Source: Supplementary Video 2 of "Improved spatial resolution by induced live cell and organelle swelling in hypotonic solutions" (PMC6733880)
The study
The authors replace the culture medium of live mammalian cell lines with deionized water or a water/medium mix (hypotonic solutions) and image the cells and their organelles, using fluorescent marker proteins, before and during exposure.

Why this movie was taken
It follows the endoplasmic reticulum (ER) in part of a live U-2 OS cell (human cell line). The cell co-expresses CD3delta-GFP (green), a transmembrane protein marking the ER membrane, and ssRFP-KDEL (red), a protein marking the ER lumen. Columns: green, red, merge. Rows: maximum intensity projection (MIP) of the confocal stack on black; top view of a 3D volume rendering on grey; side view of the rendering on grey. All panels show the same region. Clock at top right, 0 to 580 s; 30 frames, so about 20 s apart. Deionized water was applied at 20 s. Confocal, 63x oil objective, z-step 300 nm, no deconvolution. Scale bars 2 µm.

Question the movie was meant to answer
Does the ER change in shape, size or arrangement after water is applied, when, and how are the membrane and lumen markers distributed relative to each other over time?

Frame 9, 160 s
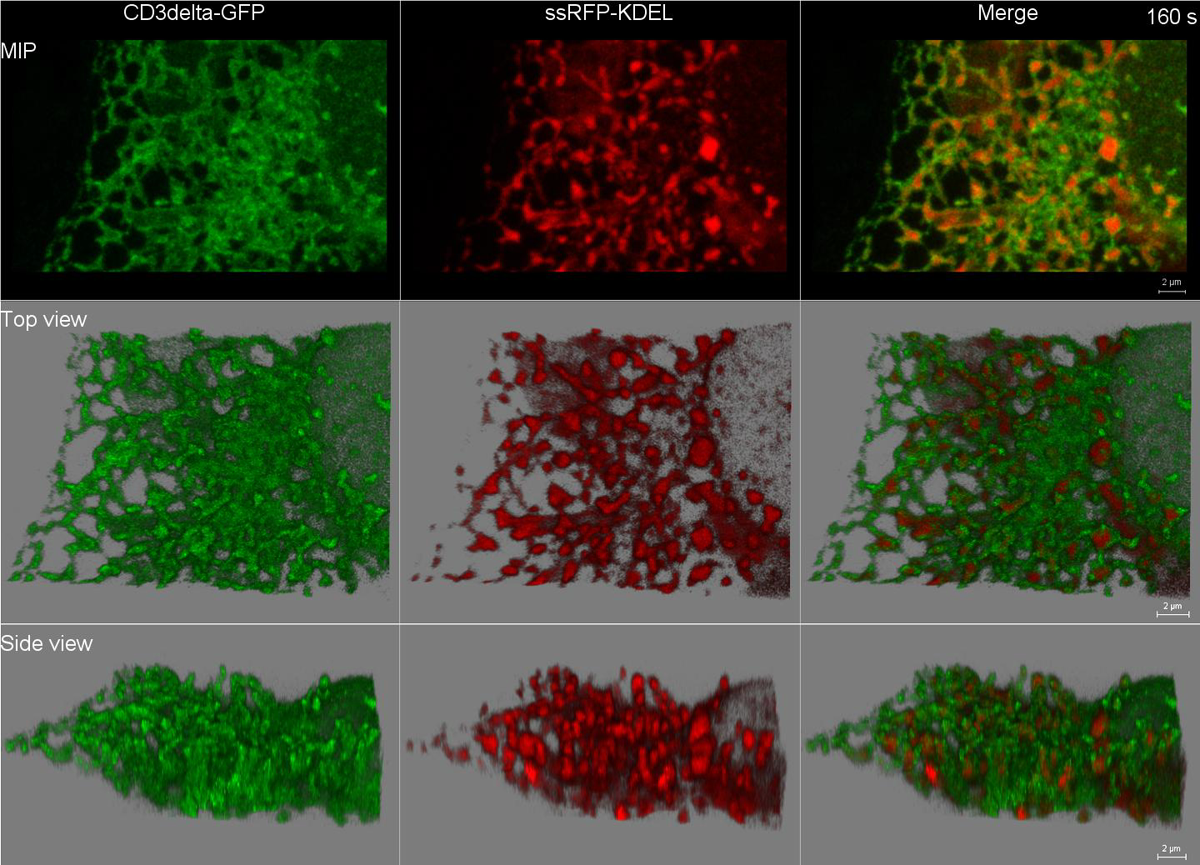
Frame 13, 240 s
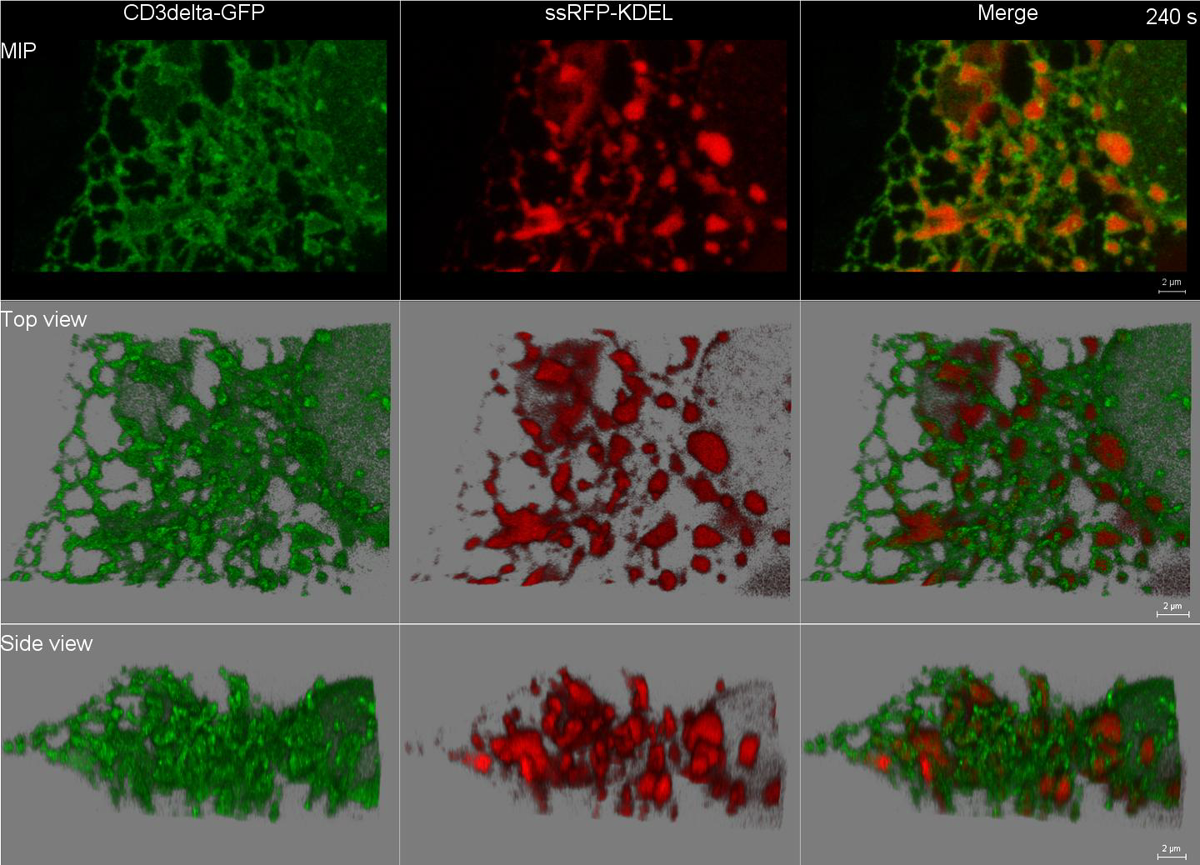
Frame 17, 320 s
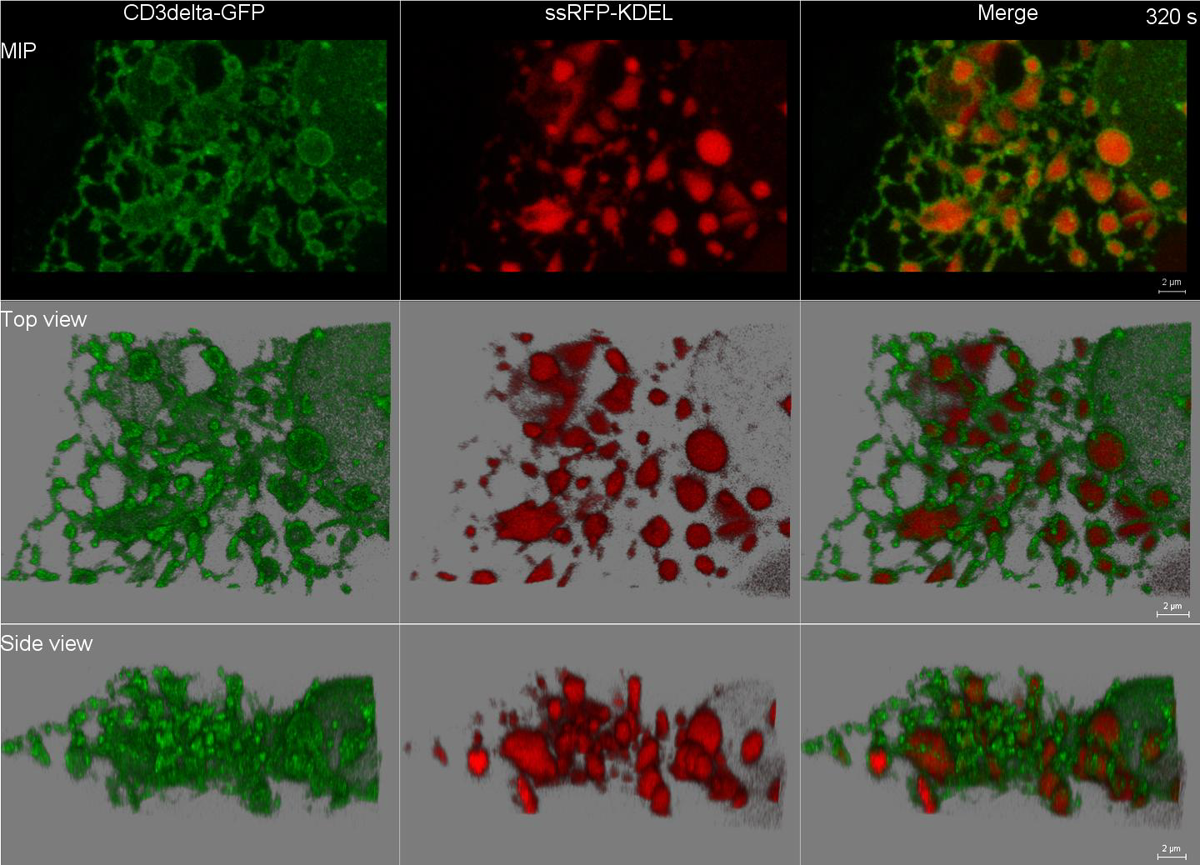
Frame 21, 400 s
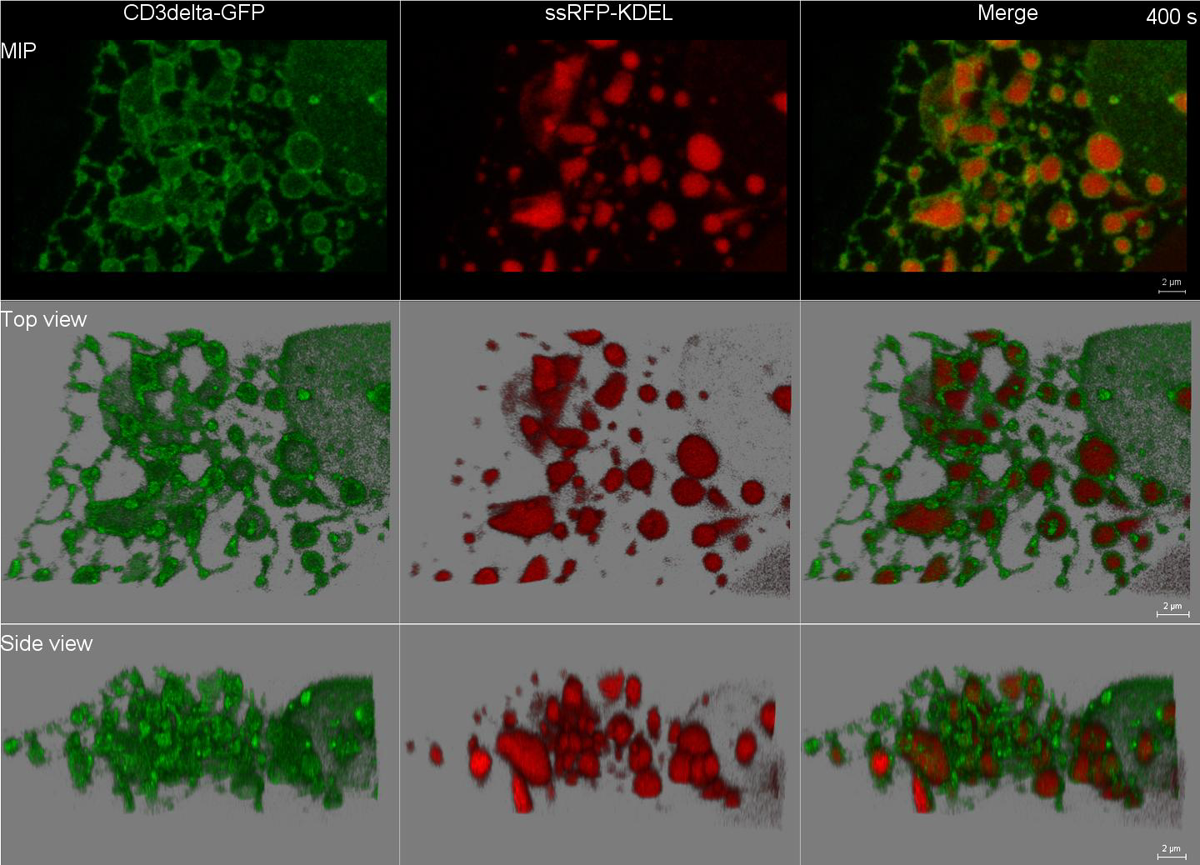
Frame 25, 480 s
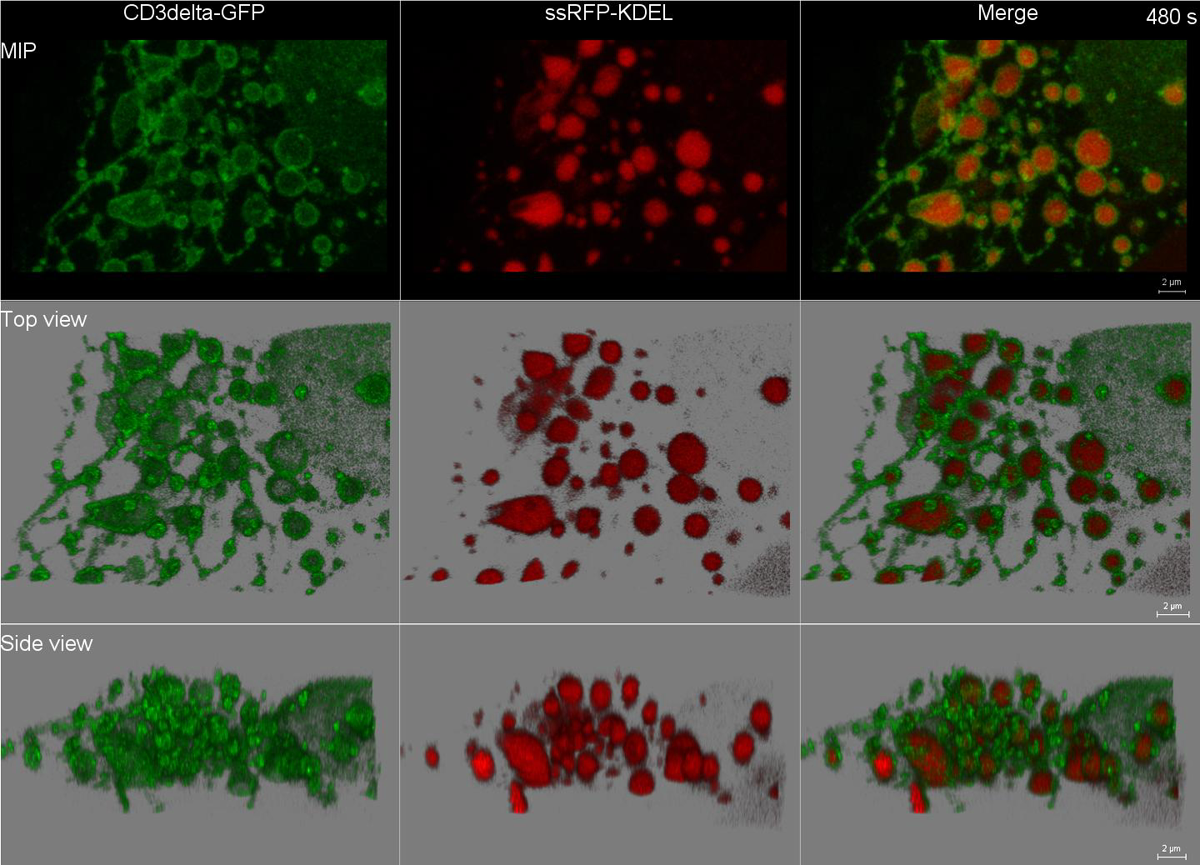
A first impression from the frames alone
A patch a few micrometres wide keeps a smooth arc-shaped border and crescent-shaped KDEL while the ER around it vesiculates. Seen: a diffuse, dual-labelled patch appears around 100-140 s. From about 400 s it has a smooth curved border facing the cell edge, with weak, even signal and brighter curved KDEL pieces on its inner side. It persists to 580 s. A sheet simply breaking into vesicles would not obviously keep such a border. Inference: it could be a flattened giant cisterna held against the plasma membrane at ER-plasma membrane contacts, ER wrapped around a swollen unlabelled organelle, or a large compartment with dilute lumen. In the first case, adhesion would resist the tension that rounds other compartments.

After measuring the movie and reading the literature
One ER patch lags while neighbours round up
When water makes one cell's endoplasmic reticulum swell into round bubbles, one patch a few micrometres wide first turns from a net into a smooth, sharp-edged area and only slowly gives way to bubbles, with a crescent still left at the end of the film.

Untested first: depth, contact with the plasma membrane and any enclosed organelle could not be examined, and the one membrane-number test leaned against a flat closed double sheet. The claim therefore covers 1 patch in 1 U-2 OS cell, as a shape and its time course.

When water is applied, the ER turns from a net into red-filled, green-rimmed round bodies. One patch lags. Its site is open polygonal network before water. Smooth area there is near zero until 60 s, 1.9 µm² at 100 s and 7-9 µm² from 200 to 440 s, partly counting overlying bodies. By eye, smaller smooth pieces merge. A convex border toward the cell edge is visible from about 340 s. In 4 of 5 frames fitted it follows a circle within 0.015-0.035 µm and is as sharp (0.31-0.35 µm) as the round bodies (0.32-0.34 µm); frame 18 fitted badly. Out-of-focus light alone does not make that border.

The first reader's account needs correcting: the patch does not simply persist. It narrows to a crescent by 580 s while red bodies occupy its inner side.

Its lumen signal is 0.15-0.4 of that in round bodies and is higher at the rim than just inside, which suggests a thin compartment. But its membrane signal is about 0.9 of one face-on membrane, where a flat closed cisterna should approach twice that; projection confounds the test. I prefer slow rounding of a thin compartment (about 50%), then ER curved round an unlabelled object (22%), then dilute lumen (15%). Adhesion at plasma-membrane contacts (8%) is possible but not needed: excess membrane would also delay rounding (inference). The soft red inner streaks may be blurred or cut-off lumen.

Repeats: 0 of 2 other movies. But Supplementary Fig. S2, opened on re-check, shows smooth angular sheet-like ER at 90 s in 2 of 2 HeLa cells, mostly round at 240 s, with some odd shapes and unequal lumen brightness. That makes a sheet-like stage ordinary and also supports the dilute-lumen rival. Fig. 4a prints this very crescent unremarked; by eye it matches the movie's end although captioned 200 s. The text describes rounding and large units only. Later work argues that swelling minimises surface-to-volume ratio.

What is left as new is the slow time course of one patch. Raw z-slices and a plasma-membrane marker would settle the rest.

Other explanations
1. ER curved round a swollen unlabelled object or the cell-surface dome: about 22%. For: convex arc, rim brighter in both channels, single-membrane-like green; dark spaces beside it; a red-poor notch inside another body in the Fig. 4a single slice. Against: no closed ring appears; no marker for another organelle.
2. Large compartment with dilute lumen: about 15%. For: green face and rim values resemble those of bodies (46-48 and about 70 vs 52-53 and about 73); Fig. S2 shows rounded compartments with visibly dim lumen. Against: lumen is lowest just inside the rim rather than in a thick middle.
3. Flattened cisterna held on the plasma membrane at contact sites (first reader's lead idea): about 8%. For: smooth border facing the cell edge. Against: it shrinks and reshapes; nothing tests contact.
4. Out-of-focus light: about 2% for the green arc (edge width equals bodies). The soft RED inner streak may well be this: it lacks a green rim in frames 12-20.
5. Pre-existing sheet exposed as the ER thins: about 3%; the site shows open polygons before water.

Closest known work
Nearest: PMC6733880 (source, opened): Fig. S2 shows sheet-like then round ER in 2 HeLa cells, Fig. 4a prints this crescent. Left as new: only the time course of one patch (net, smooth patch, crescent over about 8 min), its measured sharp border and its low lumen signal.
PMC11069511 (passages opened): hypotonic giant ER vesicles; argues swelling minimises surface-to-volume ratio and that more sheets (Climp-63) give larger vesicles. Differs: end states, no slow-rounding intermediate in the passages read. It cites King et al. 2020 PNAS on ER at organelle contacts, which I could not open.
PMC7033103 (abstract opening only): giant ER vesicles, end product.
PMC11214096 (abstract opening only): nanotubes turn into double-membrane sheets in artificial vesicles, on deflation, the opposite direction.
PMC8995094 (abstract opening only): tethers elongate cortical ER; supports the contact-site rival in principle only.

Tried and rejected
Out-of-focus light as source of the border (edge width). Channel misregistration and late saturation. Depth from top and side renderings: not recoverable. One- versus two-membrane test: about 0.9, against a flat closed double sheet, confounded by projection. Smooth-area detector: finds the nuclear region in frame 2 (13.6 µm²) and almost nothing at the site before water, but later also takes in round bodies. Arc fit poor in frame 18; first script crashed. Haze in Video 9 as a repeat.

